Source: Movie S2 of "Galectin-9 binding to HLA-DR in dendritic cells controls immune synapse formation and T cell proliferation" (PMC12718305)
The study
The authors deplete the sugar-binding protein galectin-9 (gal9) from dendritic cells (DCs), which present antigen to T cells, and test what this does to DC-T cell contacts and T cell responses.

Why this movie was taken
It is the gal9-knockdown condition of a live-imaging comparison; Movie S1 is the control with non-targeting siRNA. Human monocyte-derived DCs were electroporated with gal9 siRNA, treated with the superantigen SEB, and mixed with autologous T cells just before imaging. DCs are magenta (CellTrace Far Red) and T cells green (CFSE); both dyes only mark cell identity and do not report activation or gal9. The colours lie over a grey background image, in a single panel. Unlabelled round cells are also visible; the paper does not say what they are. The methods give one image every 3 min for 2 h; this file has 29 frames, and whether it covers the whole recording is unsure. The caption mentions a yellow timestamp in minutes, but none is readable in the frames checked. No scale bar is seen.

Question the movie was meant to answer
How do T cells move around gal9-knockdown DCs, do they contact them, and how long does any contact last?

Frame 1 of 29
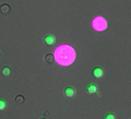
Antigen presentation needs a T cell to find a dendritic cell (DC), press its membrane against it and stay long enough to signal. In other work, T cells crawl over DCs, LFA-1 on the T cell grips ICAM-1, and T cell receptor engagement turns a brief touch into an immune synapse lasting minutes to hours. Here SEB can bridge MHC class II on the DC to T cell receptors carrying suitable Vβ chains, so more T cells can respond than would recognise any one peptide. Galectin-9 binds surface glycans and can crosslink glycoproteins, so its depletion from the DC could alter membrane organisation, adhesion or signalling; the movie tests whether contacts still form and last.

At the start, the cells are mostly separate. The larger DC has one CFSE-labelled T cell nearby, but a gap of about half a T cell diameter remains, so they are neighbours rather than partners. Only an unlabelled cell of unknown type abuts this DC. The smaller DC has no T cell neighbour, and the other T cells lie free. The T cells are mostly round, without an obvious leading edge or uropod, although one below the DC has a slightly uneven outline. The DCs show no clear dendrites, probably because the cells were only recently mixed and have barely spread or polarised.

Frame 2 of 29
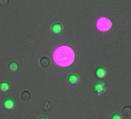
The T cell beside the larger DC has not been drawn in: it now lies more than one T cell diameter away, so its earlier position shows proximity without capture. A synapse would normally need integrin grip and sustained receptor signalling to arrest the T cell, and neither cell shows a flattened interface or stretched tether. The unlabelled neighbour, which did abut this DC, has separated from it, so that contact was not held either. Meanwhile, the T cell on the opposite side has probably come closer, assuming it is the same cell, but a clear gap remains.

Several T cells, an unlabelled cell and the smaller DC shift in roughly the same direction while most stay round. That suggests settling or fluid drift contributes much of the motion; amoeboid crawling would usually give a leading edge and uropod. One T cell below the DC is an exception: its CFSE outline has become ragged, with small projections on several sides, which could be blebbing. The larger DC moves little, perhaps because it is better attached. One lost neighbour cannot be attributed to galectin-9 depletion, and a touch shorter than the nominal 3 min interval could be missed.

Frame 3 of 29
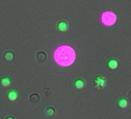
The T cell that had approached the larger DC from below did not form a contact. It now lies farther off, at more than a T cell diameter, while the T cell above stays clear and the unlabelled neighbour has moved further away. No T cell touches either DC, so there is no arrest to suggest integrin grip or an immune synapse.

Drift explains less than I suggested: if cell identities are matched correctly, many cells still move in a shared direction, but the lower T cell and an unlabelled cell move partly against it, and the two neighbouring T cells separate. Slow crawling could add this variation, but the T cells stay round without a clear leading edge, so local flow or weak attachment remains possible. The larger DC again barely moves, consistent with firmer adhesion.

One T cell has ragged, patchy CFSE signal, possibly blebbing from stress or early death, although compression may exaggerate it.

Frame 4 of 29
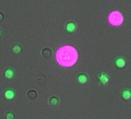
No T cell has docked on either DC, so nothing yet suggests that integrin grip or receptor signalling has arrested one. The lower T cell has drifted back toward the larger DC, but its gap is still more than a T cell diameter; the upper one slides past without closing its gap. The unlabelled neighbour comes closer to the DC without touching.

Movement again looks largely passive: upper cells, including the smaller DC, shift sideways together, while many lower cells move upward, as if carried by a curved current. The speed is no test: roughly one cell diameter per nominal 3 min is also possible for a crawling T cell. But the T cells remain round, and the smaller DC travels with them. A few cells at the lower left move differently, so some motility or uneven attachment remains possible. The larger DC lags, consistent with firmer adhesion or drag.

The ragged T cell stays irregular and moves much like its smooth neighbour, making stress or blebbing slightly likelier than a one-frame artefact.

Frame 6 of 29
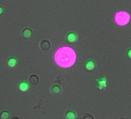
A T cell is now closing on the larger DC, but it has not bound. The upper T cell has cut its gap to about half a T cell diameter, mostly in the last interval, yet it stays round and shows no visible contact zone, so nothing indicates integrin grip or a synapse. The lower T cell skirts the DC at about one T cell diameter, and the unlabelled neighbour retreats; being nearby is evidently not enough for capture.

The single curved current I suggested now fits less well. Many cells first move upward, but then the upper T cell descends while the faintly labelled T cell farther to its side keeps rising. Individual crawling or small local eddies could explain this, and without visible polarity I cannot separate them.

The ragged T cell no longer travels with its smooth neighbour, and its irregular outline keeps changing. That favours blebbing or active protrusion over an artefact, but does not establish death.

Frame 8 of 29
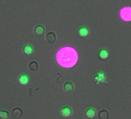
The closest approach to the larger DC ends without capture. The upper T cell lingers about half a T cell diameter away, then moves off mostly in the last interval, leaving about one and a half diameters. It stays round and forms no flattened interface or tether, so nothing suggests that integrins or SEB-bridged receptors engaged. The lower T cell also leaves, first outward and then upward around the DC. With no visible touch, this looks like failed encounter rather than a synapse breaking, and cannot be assigned to galectin-9 loss.

Cells take different paths: several T cells move sideways first, while the upper T cell and smaller DC do so later. Uneven flow or loose crawling both fit. The larger DC shifts slightly again, by far less than the T cells do, so it is probably attached, though not rigidly.

The ragged T cell keeps CFSE-filled projections all round rather than developing one leading edge, favouring blebbing or fragmentation over directed migration; death remains unproven.

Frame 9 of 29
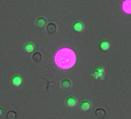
The larger DC still has no T cell partner: the T cell above it moves further off, to about two T cell diameters, while a weakly labelled T cell below comes closer but leaves a gap of about one. Part of that approach comes from the DC shifting slightly toward the T cell, so it need not reflect T cell attraction. Both cells stay round, with no sign of adhesion or synapse formation.

Most cells, including the smaller DC, move upward together, which again favours fluid drift. But one T cell at lower left moves outward, and two T cells below the DC converge to about half a diameter. Uneven flow could do this, though weak crawling is not excluded. The larger DC's small shift against the main movement suggests loose attachment or a local eddy, not simply drag.

The ragged T cell's projections are now uneven and bunched toward its lower side. It is carried upward, away from them, so they could resemble a trailing uropod, but their clumped form still fits blebbing or fragmentation better.

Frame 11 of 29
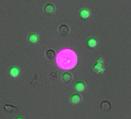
The weakly labelled T cell below the larger DC may be making its first close encounter: it closes most of its gap in the first interval, then stays about a quarter of a T cell diameter away while shifting sideways under the DC. Many neighbours keep rising during that second interval, so something may be slowing it. Fine membrane contacts too thin to resolve could do this, as could fluid slowing and diverting near the DC surface. It remains round with no flattened interface, so a synapse is not established.

An unlabelled cell also reaches the DC edge, while a brighter T cell on the opposite side approaches to within two diameters. This convergence of different cells favours converging flow over attraction of T cells alone, though crawling is not excluded.

The smaller DC is carried out of view, without a contact seen. The ragged T cell has stretched into separate lobes, further supporting blebbing or fragmentation.

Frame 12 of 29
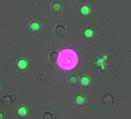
The possible close encounter ends without capture: the weakly labelled T cell slides out from under the larger DC, widening its gap from about a quarter to two thirds of a T cell diameter. It stays round and leaves no visible tether, so my suggestion that fine membrane contacts were slowing it loses support, although a brief, weak touch remains possible. It moves slightly down as most T cells rise, so it may be crawling or deflected by flow around the DC. A brighter T cell draws near it but remains over one diameter from the DC.

The closest partner is instead the unlabelled cell, which now overlaps the DC edge. It moved inward and slightly downward, against the general rise, so adhesion is possible, but it could simply lie at another depth, and its identity is unknown.

The ragged T cell now carries several narrow, separate projections. Blebbing or fragmentation still fits best, without proving death.

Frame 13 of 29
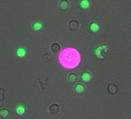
T cells gather below the larger DC, but none is captured. The weakly labelled T cell keeps station rather than continuing away, its gap closing slightly to about half a T cell diameter. The brighter T cell comes within about one diameter, and a third rises quickly to join them. All three stay round and separate, so there is no sign of integrin grip or a synapse. Convergent flow slowing beneath the large DC could collect them; weak crawling is still possible.

The DC's most persistent neighbour is instead the unlabelled cell, which stays at its edge for a third consecutive frame. It moves about one cell diameter along the DC's flank, and their outlines still meet although it no longer overlaps the DC. That looks like rolling or sliding on loose, renewable adhesion, though flow could also push it round the surface. Without a label, it may be a poorly loaded T cell or another cell type.

The ragged T cell curls into a CFSE-bright crescent around a dark hollow. Because its lobes stay together while it is carried upward, they are probably still connected, favouring blebbing or active membrane deformation over complete fragmentation.

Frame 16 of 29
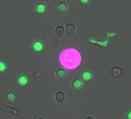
The larger DC still fails to hold a T cell, although the weakly labelled one makes a second close pass. It first slips slightly away, then slides around the DC's underside to about a quarter of a T cell diameter or less, about as near as before. It stays round, with no visible flattened interface, so neither a synapse nor firm integrin adhesion is established. Its two brighter companions linger about one diameter from the DC while many cells rise past; the DC may shelter them from flow, though weak attachment or slow crawling could also hold them back.

The unlabelled neighbour overlaps the DC again, then leaves upward with the general movement. It was at the DC's edge in four successive images, so if it touched continuously the contact lasted about 9 to 15 min at the nominal interval. Adhesion strong enough to slow it but too weak to hold it would fit; so would lying at another depth or being trapped by local flow.

The ragged T cell flattens and stretches into a strand more than three T cell diameters long. One end looks almost detached in the last frame, but a dimmer CFSE-filled bridge still joins it to the bent main body. The remnant is therefore lengthening and thinning rather than clearly breaking up, possibly after cell death.

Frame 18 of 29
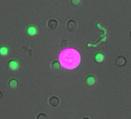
The weakly labelled T cell is now probably touching the larger DC, the strongest candidate contact by a CFSE-labelled cell so far. It first slides from the DC's underside toward its flank at about a quarter of a T cell diameter or less, then closes the gap in the last interval. It follows the DC's curve while its two brighter companions separate and leave, each to about one and a half diameters away. Weak adhesion or rolling could explain the difference, although it moves in the same upward direction as most cells, so flow around the DC could also press it there. With no clear spreading or leading edge, and contact in one frame only, a synapse is not established.

The ragged T cell has drawn out further into one curved, uneven strand about four T cell diameters long, with no intact cell body left beside it. Apoptotic T cells can bleb and put out string-like protrusions, but beads on a string are typical of dying monocytes; Jurkat T cells normally do not form them unless blebbing and pannexin 1 are blocked (PMC4490561). Apoptotic disassembly is possible here, then, but so is a collapsed, stretched membrane remnant, and no death marker separates them.

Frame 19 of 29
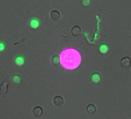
The weakly labelled T cell stays against the larger DC for a second frame, so their probable contact has lasted about one nominal 3 min interval, or longer than a momentary touch. The contact is not fixed, because the T cell slides a little over half its own diameter up the DC's flank while the DC barely moves. Weak integrin bonds that break and re-form would allow such rolling, but flow pressing it against the DC fits too: nearby free T cells drift upward and toward the DC. Neither cell's outline visibly flattens where they meet, even in transmitted light, which the DC's bright label does not obscure. Shape alone cannot exclude a synapse: in mouse T cells on DCs, many flattened against the DC while keeping a round outline, but those contacts lasted over an hour (PMC4549951). The sliding here is therefore better evidence against arrest than the roundness.

The strand from the ragged T cell opens into a hook, still apparently continuous, which supports a flexible remnant over separate fragments.

A cell entering below the DC carries only faint CFSE, so some "unlabelled" cells could be poorly loaded T cells.

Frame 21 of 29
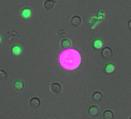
The weakly labelled T cell has lost its grip on the larger DC and then come back, so the contact was reversible. In the first interval it pulls away, opening a gap of about a third of its diameter. It had touched in two successive images, so if contact was continuous it lasted roughly 3 to 9 min at the nominal interval. Nearby T cells shift the same way, so drift alone could have broken weak adhesion.

Assuming it is the same cell, it then travels about two diameters, ending at the DC's upper side almost or just touching. It outruns its neighbours, which move in varied directions, favouring some crawling or a local eddy. It remains round without a flattened interface: repeated sampling fits better than a stable synapse, and a galectin-9 effect cannot be inferred here.

The beaded strand bends sharply, then folds into a tangle, again behaving like a flexible remnant. More faintly labelled cells enter below, strengthening the case for uneven CFSE loading.

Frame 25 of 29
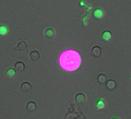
The weakly labelled T cell's second encounter with the larger DC was also transient: by the next frame its gap was about one and a third T cell diameters, so any contact lasted less than 6 min at the nominal interval. It left upward by roughly the distance nearby T cells travelled, so drift probably carried it away, and any integrin or SEB-bridged bonds were too weak to resist. After coming back to about one diameter, it moves out to about two, with a final sideways step its neighbours do not share; crawling or a local eddy could cause this. No labelled T cell replaces it, and the DC still shows no dendrites.

A brighter T cell entering below has a changing bulge and uneven CFSE, which could be early polarity or blebbing. The beaded remnant folds, then unfurls as it is carried upward, behaving as a passive, flexible string. Whether galectin-9 loss shortens these contacts needs the control.

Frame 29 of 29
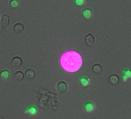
The movie ends with a T cell approaching the larger DC but not bound. The brighter T cell cuts its gap from about four T cell diameters to one, outrunning the two unlabelled cells ahead of it, then slows in the last interval while the smooth T cell behind it moves more than a diameter. It puts out blunt projections all round, then one on its trailing side, and finishes more compact. Crawling with a brief uropod fits, but so does blebbing in an eddy. Two other T cells enter lobed or pointed, so not all intact-looking T cells here are round.

The faintly labelled T cell also stays about one diameter from the DC, while the weakly labelled former partner leaves. A granular clump, probably debris, moves almost a T cell diameter per interval, as far as many T cells do. Passive transport can therefore match their pace, and speed alone does not show crawling.

Across the movie, only one CFSE-labelled T cell probably touched this DC, twice and briefly, while an unlabelled cell stayed at its edge for longer, about 9 to 15 min, before leaving; no stable synapse is visible. One DC, with passive motion and no control in this recording, cannot assign that to galectin-9 loss.

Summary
A T cell must meet a DC, grip it through integrins and hold still while its receptors signal; here SEB can supply the receptor link. The movie shows meetings but no lasting hold. At the nominal 3 min interval, it spans about 84 min. T cells pass the larger DC without capture at 0 and 15 min, each leaving a gap of about half a T cell diameter. An unlabelled cell abuts this DC at 0 min and is gone by the next frame; another stays at its edge at 30–39 min, sliding along it before leaving. A weakly labelled T cell passes within about a quarter of a diameter at 30 and 45 min, probably touches at 51–54 min, separates, then almost or just touches again at 60 min before leaving. Another T cell ends one diameter away. The smaller DC leaves by about 30 min without a visible contact. Cells share a slow drift, about a quarter of a T cell diameter per interval, but most of each cell's motion is its own. Debris and a degenerating T cell travel comparable distances, so passive transport can explain much of it, although crawling may contribute. That T cell meanwhile deteriorates into a long strand.

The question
Partly answered. Around the larger gal9-knockdown DC, T cells come close and leave, and only one CFSE-labelled cell probably makes contact. Its first contact spans frames 18 and 19: if continuous, it lasted between 3 and 9 min. The second, less certain contact is in frame 21 and lasted under 6 min. The longest contact is by an unlabelled cell, at the DC's edge in frames 11–14, so about 9 to 15 min; it may or may not be a T cell. Frames 1, 6 and 12 show nearby T cells that are not captured; frame 29 shows one close but unbound. No T cell visibly flattens or stops as in a stable synapse, though touches between images could be missed. The control recording (Movie S1) differs clearly: a T cell reaches the main DC by about frame 13 and remains with it to the last frame, 39, at least 78 min if the interval is the same, moving with it; an unlabelled cell stays at the same DC throughout. That fits weaker retention by galectin-9-depleted DCs. But it is one main DC per recording, and free cells move more in the knockdown one (median step about 7 pixels against 4.5), so stronger flow or a difference between individual DCs could contribute.

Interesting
1. The ragged T cell (ragged from frame 2) becomes a continuous, flexible strand about four T cell diameters long by frame 18. A similar ragged cell and strand appear in the control, so this does not require galectin-9 loss. Apoptotic disassembly may contribute, although beaded strings are typical of dying monocytes and not normal for Jurkat T cells (PMC4490561). I am confident of the shape change, but not of death. Annexin V, a caspase-3 reporter and caspase inhibition would test it.

2. The same weakly labelled T cell, if tracked correctly, repeatedly meets the DC and slides along it (frames 11–21), and an unlabelled cell slides along it too (frames 11–14). Both may form weak, reversible adhesions, or local flow may press them there. Confidence is low. Inert beads would map flow; faster imaging with LFA-1 blockade and galectin-9 rescue would test adhesion.

3. The larger DC stays a smooth, round disc, without visible dendrites, throughout; the main control DC is more angular. In other work, galectin-9 depletion lowers RhoA signalling and impairs rear contraction in migrating DCs (PMC12456409), so an altered cortex is possible. This DC may instead be poorly attached, stressed by electroporation or unhealthy. The shape is clear; the cause is unknown. F-actin imaging, viability staining and spreading assays against control DCs would help.

